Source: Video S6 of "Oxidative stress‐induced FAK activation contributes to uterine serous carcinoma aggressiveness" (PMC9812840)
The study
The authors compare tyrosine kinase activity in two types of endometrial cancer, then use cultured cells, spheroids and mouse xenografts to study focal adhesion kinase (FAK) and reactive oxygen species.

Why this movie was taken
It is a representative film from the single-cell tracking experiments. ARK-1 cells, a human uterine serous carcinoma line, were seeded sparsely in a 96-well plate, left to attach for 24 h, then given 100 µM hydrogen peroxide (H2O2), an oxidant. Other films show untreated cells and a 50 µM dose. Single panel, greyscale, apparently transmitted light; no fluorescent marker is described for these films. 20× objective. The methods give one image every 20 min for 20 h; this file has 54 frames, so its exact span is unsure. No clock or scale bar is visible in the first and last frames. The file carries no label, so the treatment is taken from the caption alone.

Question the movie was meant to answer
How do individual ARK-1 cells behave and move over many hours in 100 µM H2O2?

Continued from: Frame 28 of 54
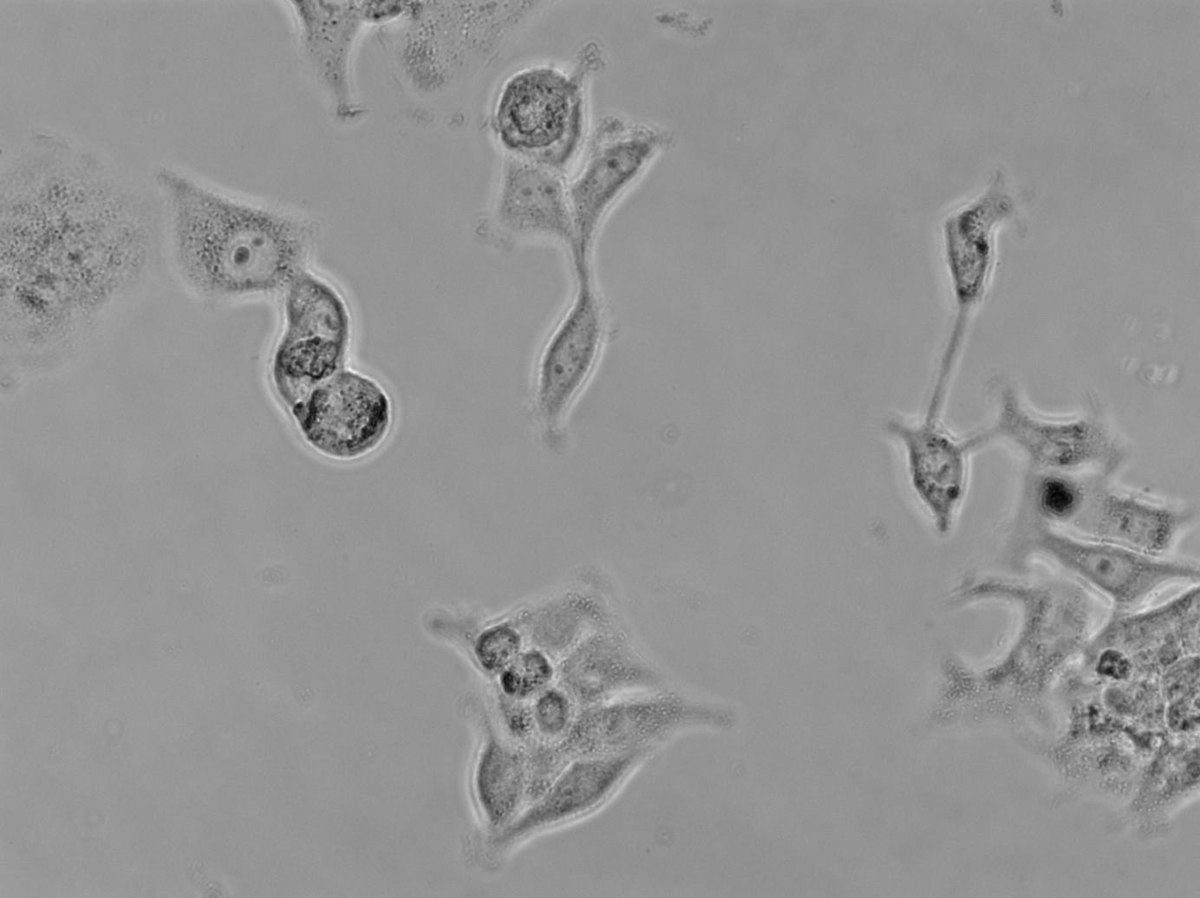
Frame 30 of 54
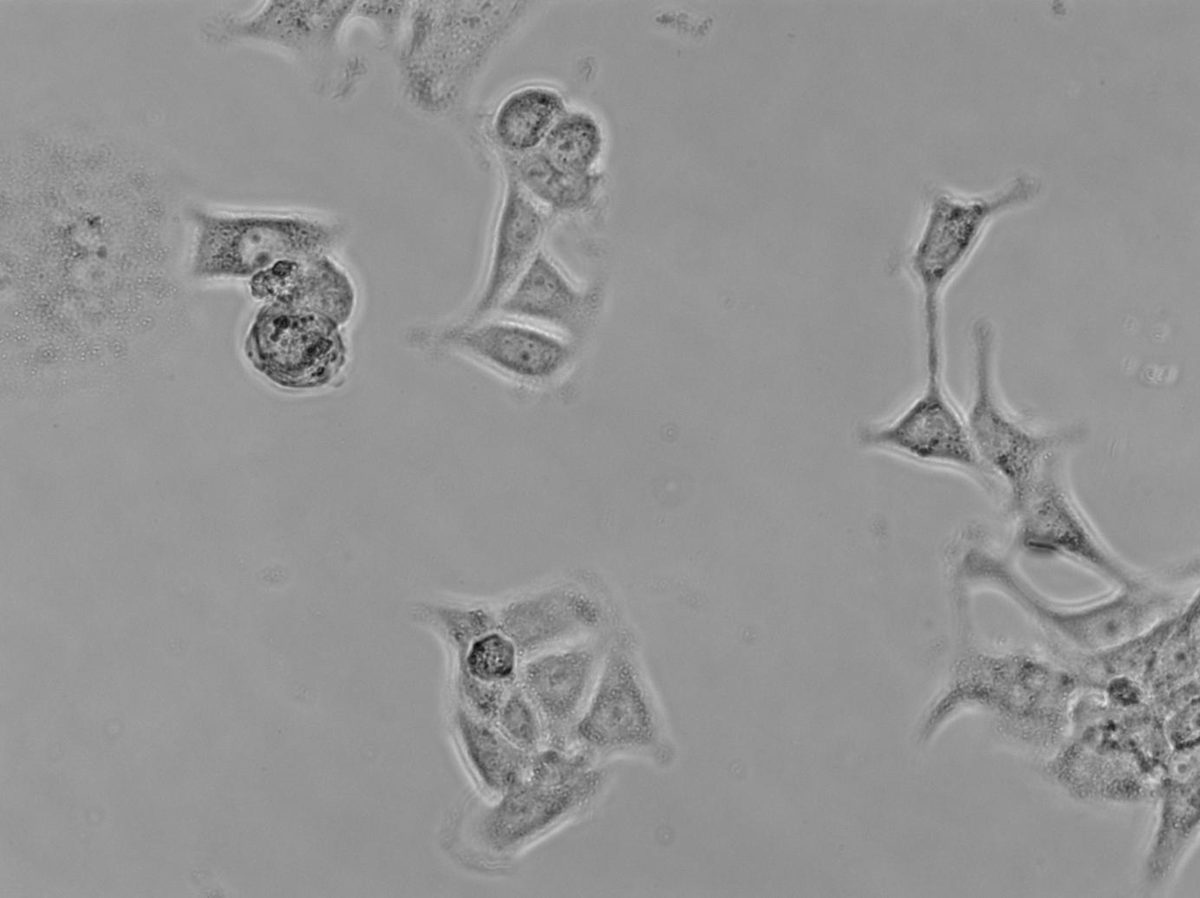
ARK-1 cells complete another division. The sphere atop the central group gives way within one image interval to two bodies that are first uneven, then similarly round, with an overlapped neighbour beneath. This confirms mitosis, about 40 min after rounding, and the spindle cell has meanwhile shortened and rejoined its group. The trio's granular lower cell stays compact without dividing; its outline turns lumpy and dark granules or vacuoles collect inside. Slow mitosis, stress and early death all remain possible. The trio's middle cell shortens against it.

The far-left sheet spreads thinner, with two or perhaps three nuclear regions in one cell, which supports failed cytokinesis. Most round bodies in the four-sided island flatten, while one dense body persists, perhaps a fragment.

The second leaver closes its crescent around a small gap, then draws back toward the cluster, trailing a curved tail. The very dark body turns from a broad disc into a thin dark line along its carrier's margin within one interval. A flat, rigid object seen edge-on would look like this, so debris riding on the cell is likelier than a rounded corpse.

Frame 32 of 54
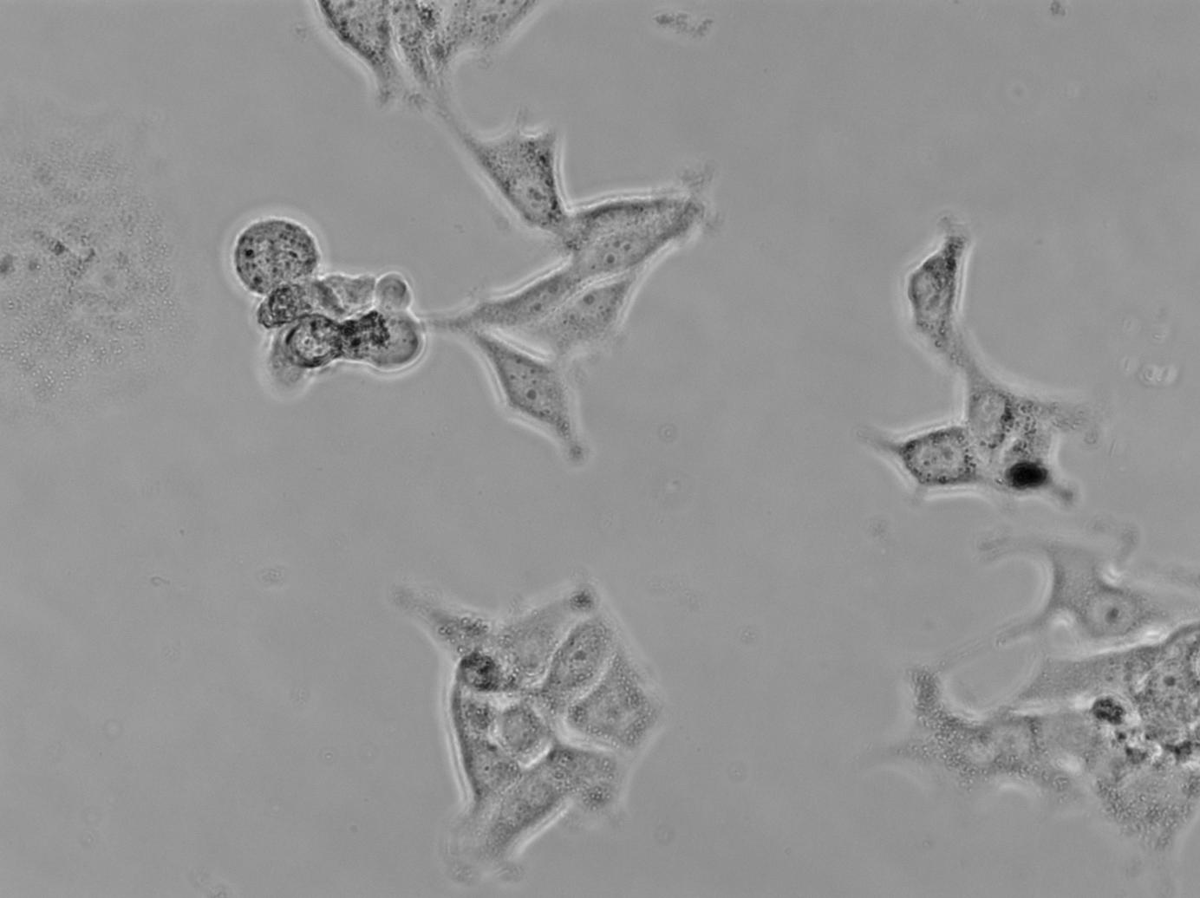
The trio's granular lower ARK-1 cell now seems to be attempting cytokinesis. It first becomes a smoother sphere, then within one image interval lengthens and pinches into two main lobes, with dark granules gathered around the waist. That is about 80 min after it rounded, against 20–60 min in most cells here, so slow mitosis looks likelier than early death. The trio's middle cell also rounds, and two smaller pale bodies then lie in its place, so it may have divided as well. The trio's upper cell rounds from flat to spherical and stays round, probably entering mitosis.

The newest central daughters flatten within one interval, so integrin adhesions are rebuilt quickly. Their group fans out, with one cell's process reaching the trio and another bridging to the upper-edge cells, so islands are linking up as others separate: the chain drops its contact with the cluster and shortens, probably by actomyosin contraction.

The very dark body stays with its carrier, first at the cell's tip as a flattened shape, then over its body, so it is attached or engulfed. The island's dense body persists but looks less compact.

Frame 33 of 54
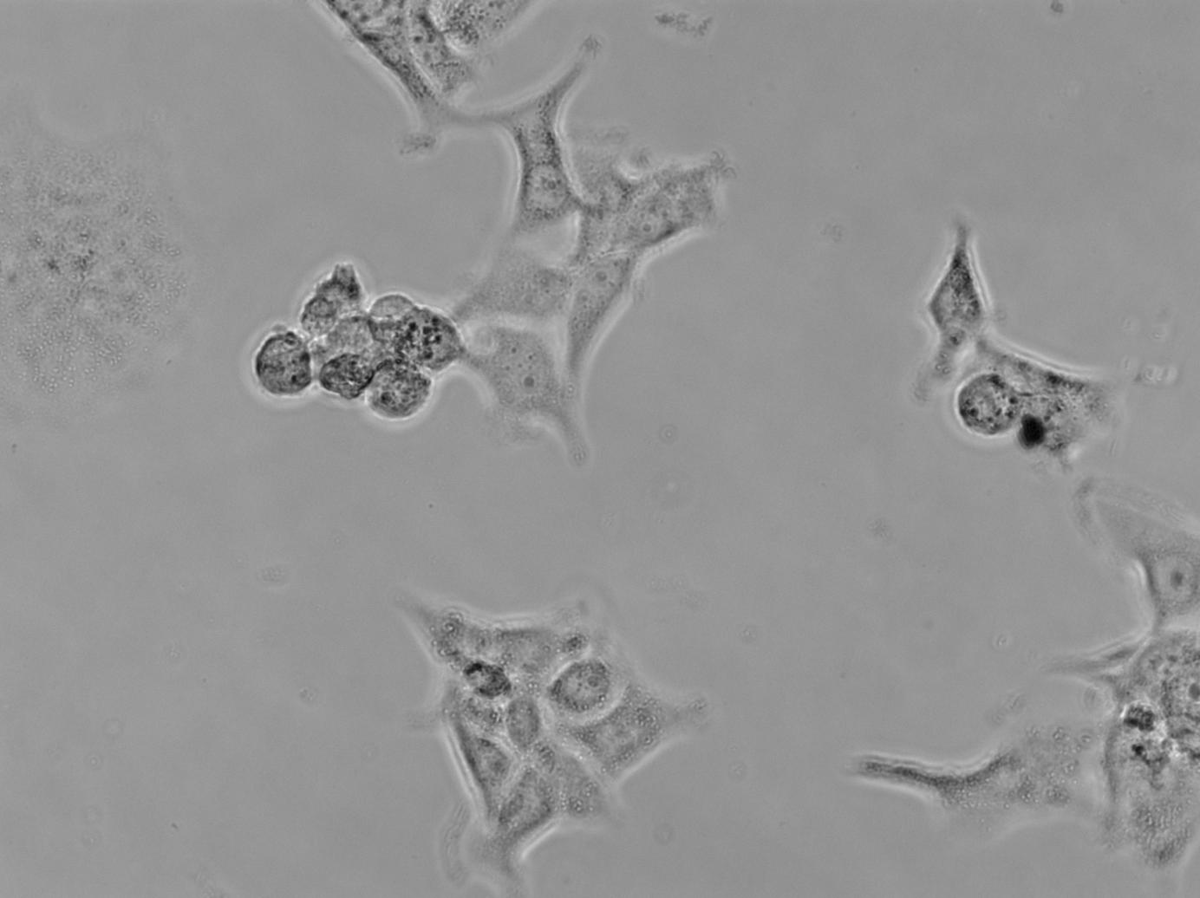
All three of the trio's ARK-1 cells have probably now gone through division. Within one image interval the large sphere and the pinched granular body are replaced by a knot of about seven bodies: several are smooth spheres, others lumpy, and one is packed with dark vacuoles. Six daughters plus the old lobed mass would account for all of them without any death. Their uneven sizes still leave blebbing or unequal division possible, as in the four-sided island's knot, which later largely flattened.

Beside it, the central cells spread thinner and now touch the knot at two places, while another stretches to the upper-edge cells, so the rounded neighbours do not stop adhesion or spreading. A chain cell rounds next to the very dark body, probably approaching mitosis, while one in the four-sided island becomes compact and oval, which could be simple contraction. The gap beside the cluster opens as its cells part, one drawing out a long process. The far-left sheet stays flat and undivided.

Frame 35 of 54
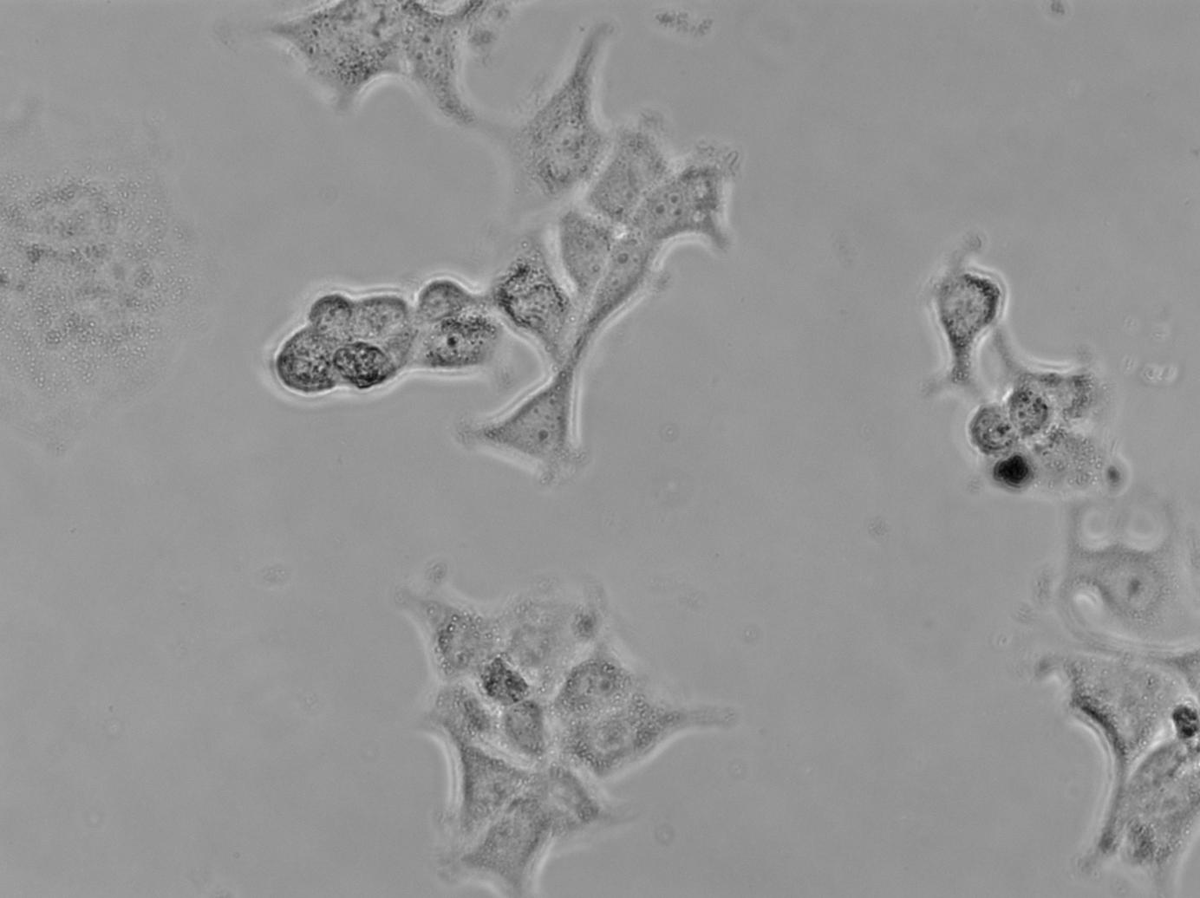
ARK-1 cells complete another ordinary division, so the mitotic machinery still works well into the film. The round chain cell elongates and pinches, then becomes two similar round daughters by the next image. Beside them, the very dark body turns from broad to a thin sliver and back again, as a flat, rigid piece of debris tumbling on the cell surface would.

The trio's knot looks viable. Its vacuole-packed body apparently flattens against the central group within one interval, then partly contracts, so it is alive and adhesive. About five other cells and the old lobed mass pack together under a smoother outline, probably through cell–cell adhesion, which fits three divisions with no daughter lost; unequal sizes still allow some abnormal products.

The four-sided island's oval cell flattens without dividing, so it had only contracted. By the cluster, the second leaver retracts its long process within an interval, while the first leaver, with its single large nucleolus, stretches toward the chain, then broadens into a curved lamella.

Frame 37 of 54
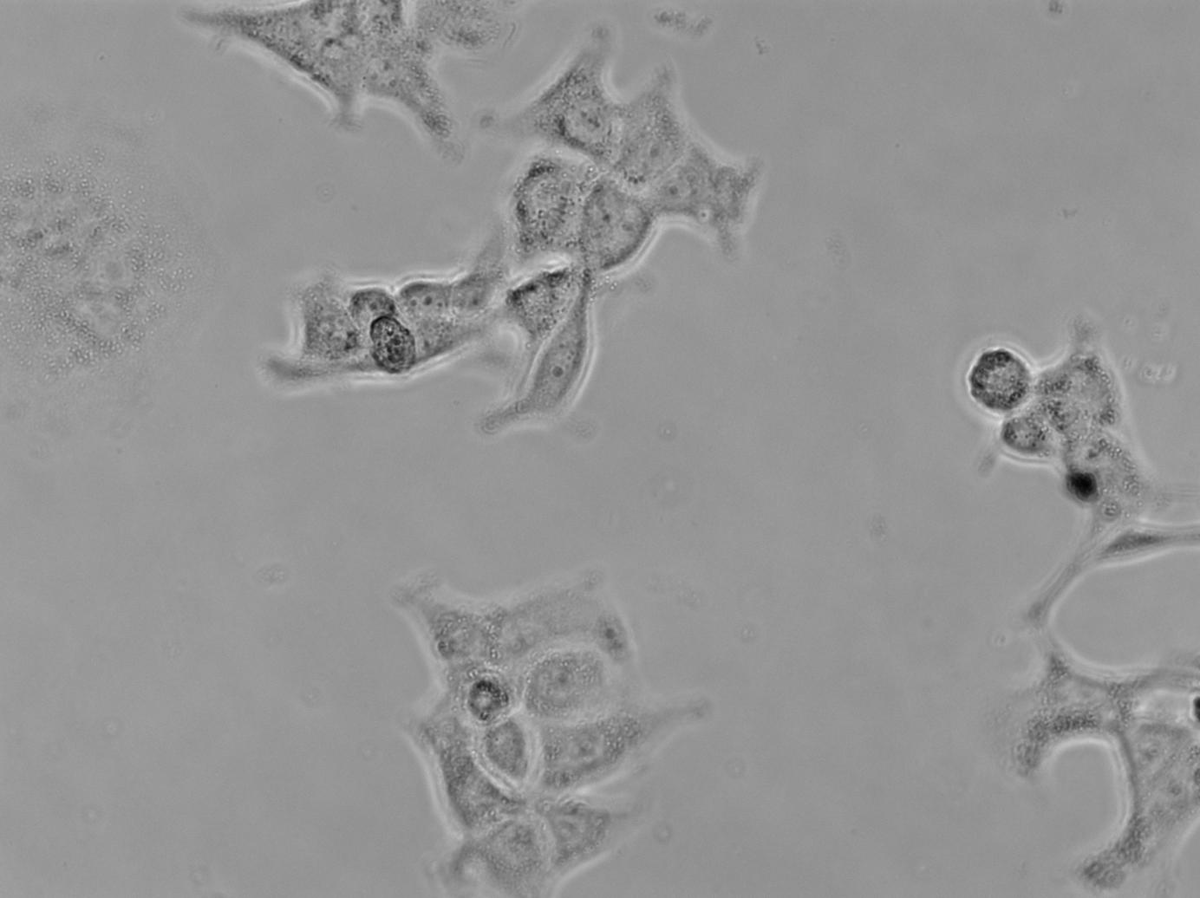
The trio's recent products are re-adhering and spreading, so most came through division alive. Over two images the knot loosens into flat cells with lamellae reaching both outward and toward the central group. Only one small cell body stays compact, beside the dense, vacuole-filled oval. The oval is the lobed mass that has been carried since the start, so it is probably the old corpse, attached to or engulfed by its living neighbours.

The newest chain daughters re-spread too, one faster than its sister. The elongated cell above them retracts its processes and becomes a granular sphere within one interval, probably entering mitosis, though stress rounding is possible. The very dark body remains attached to the chain.

The first leaver's broad curved lamella between chain and cluster collapses within one interval into narrow arms and straight retraction fibres, suggesting actomyosin contraction while some adhesions hold. Its body withdraws beyond the edge of the field, but an arm still touches the chain. The central group lets go of the upper-edge cells. The island's dense body rounds up and stays small, fitting a fragment or dying cell.

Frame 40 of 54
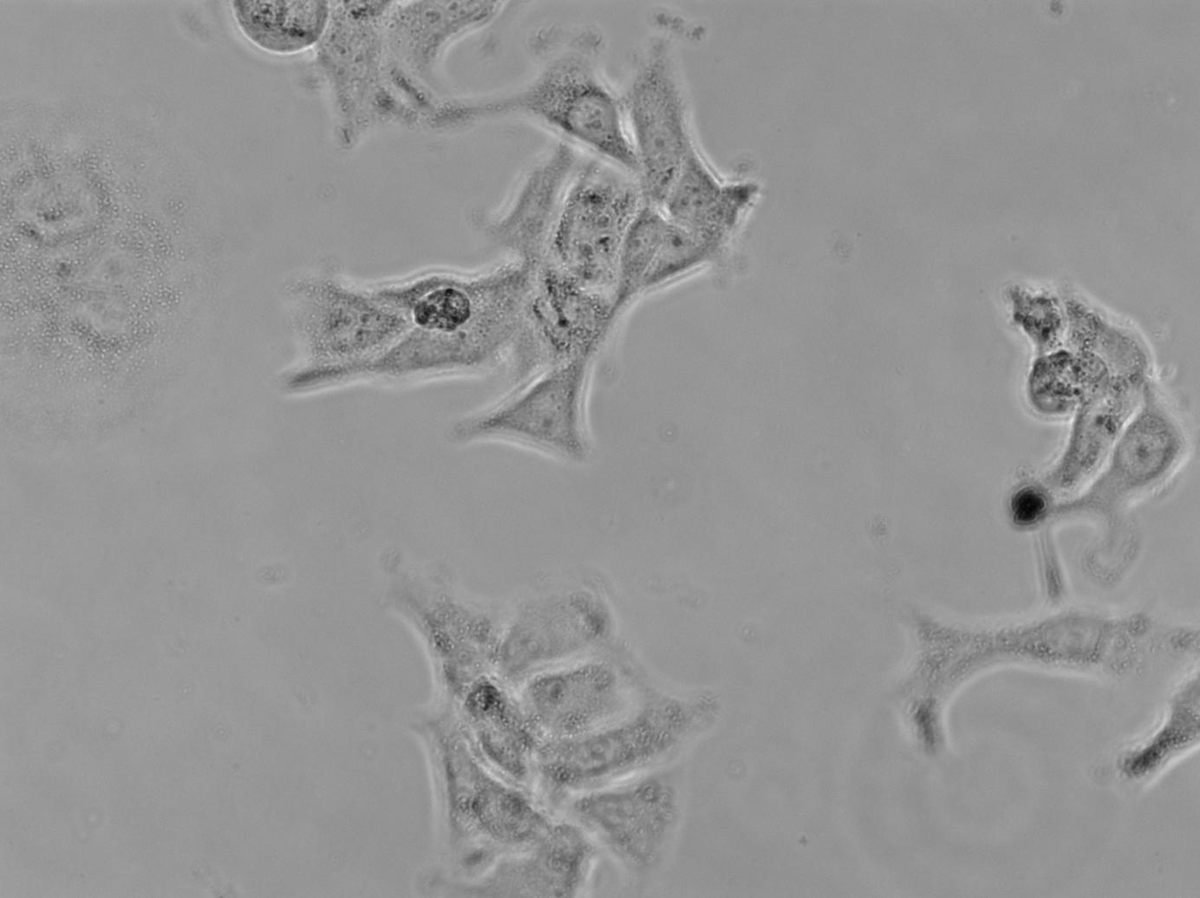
ARK-1 cells remain strongly motile and are remaking contacts within single image intervals. The cell whose narrow arm was touching the chain pulls its body back into the field, its clear nucleus and single nucleolus following that arm, and settles as a newcomer against the chain; it is very probably the cluster's first leaver. The very dark body rides on, turning edge-on once more and now at a process tip, most likely attached debris. By the cluster, the second leaver spreads into a long arch with a smooth concave edge, probably contractile actin held between adhesions at its ends, then parts from its neighbour.

The chain's granular sphere loses its round outline. It then shows what looks like an interphase nucleus and ends lobed and granular, beside a dark, ragged body. Division is not clear, so stress rounding now rivals the mitosis I favoured. At the upper edge, another cell withdraws its process and rounds within one interval, probably entering mitosis.

The trio's products keep flattening and merge with the central group, which rejoins the upper-edge cells by a thin process. Their dense oval moves with the sheet, favouring an attached or engulfed corpse. The far-left cell stays flat and undivided, and about three nuclear regions can now be made out in it.

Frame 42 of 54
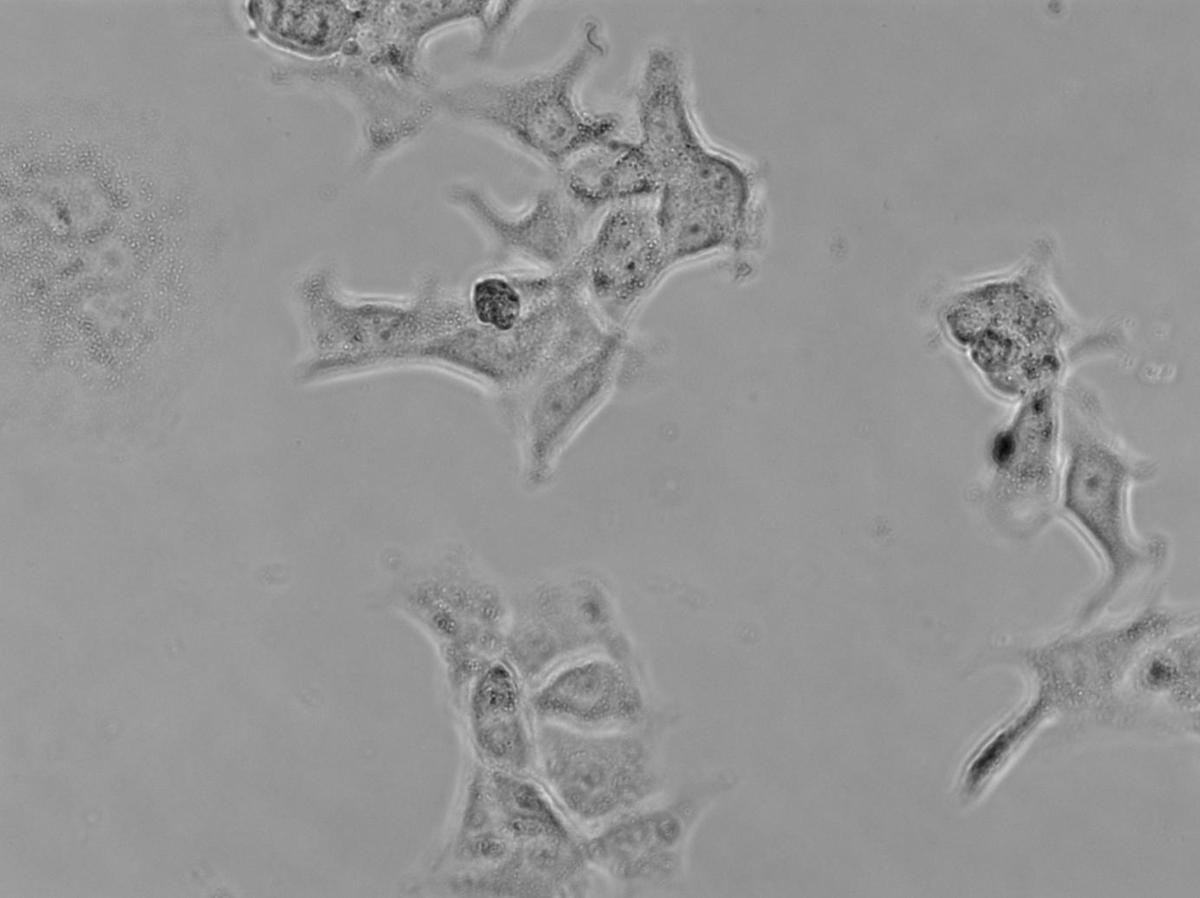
ARK-1 cells keep swapping between contraction and spreading, with no clear new division. The chain's granular cell and its ragged companion pull into one tight mass within one image interval, then push out short lamellae by the next. This re-adhesion favours transient contraction over mitosis or early death, though a dying partner could be hidden inside. The newcomer stretches into a spindle toward the arched cell, while the chain cell carrying the very dark body fans out a thin lamella.

The arched cell draws its body toward a neighbour and leaves one arm as a dense, straight tail, as expected when rear adhesions release late under actomyosin tension. At the upper edge, the sphere loses its smooth outline without a visible split, so division there is unconfirmed.

The trio's dense oval shifts toward the central group and becomes lobed and darker, strengthening the corpse reading. In the four-sided island, the dense body now lies within or over a narrow oval cell, which suggests possible engulfment.

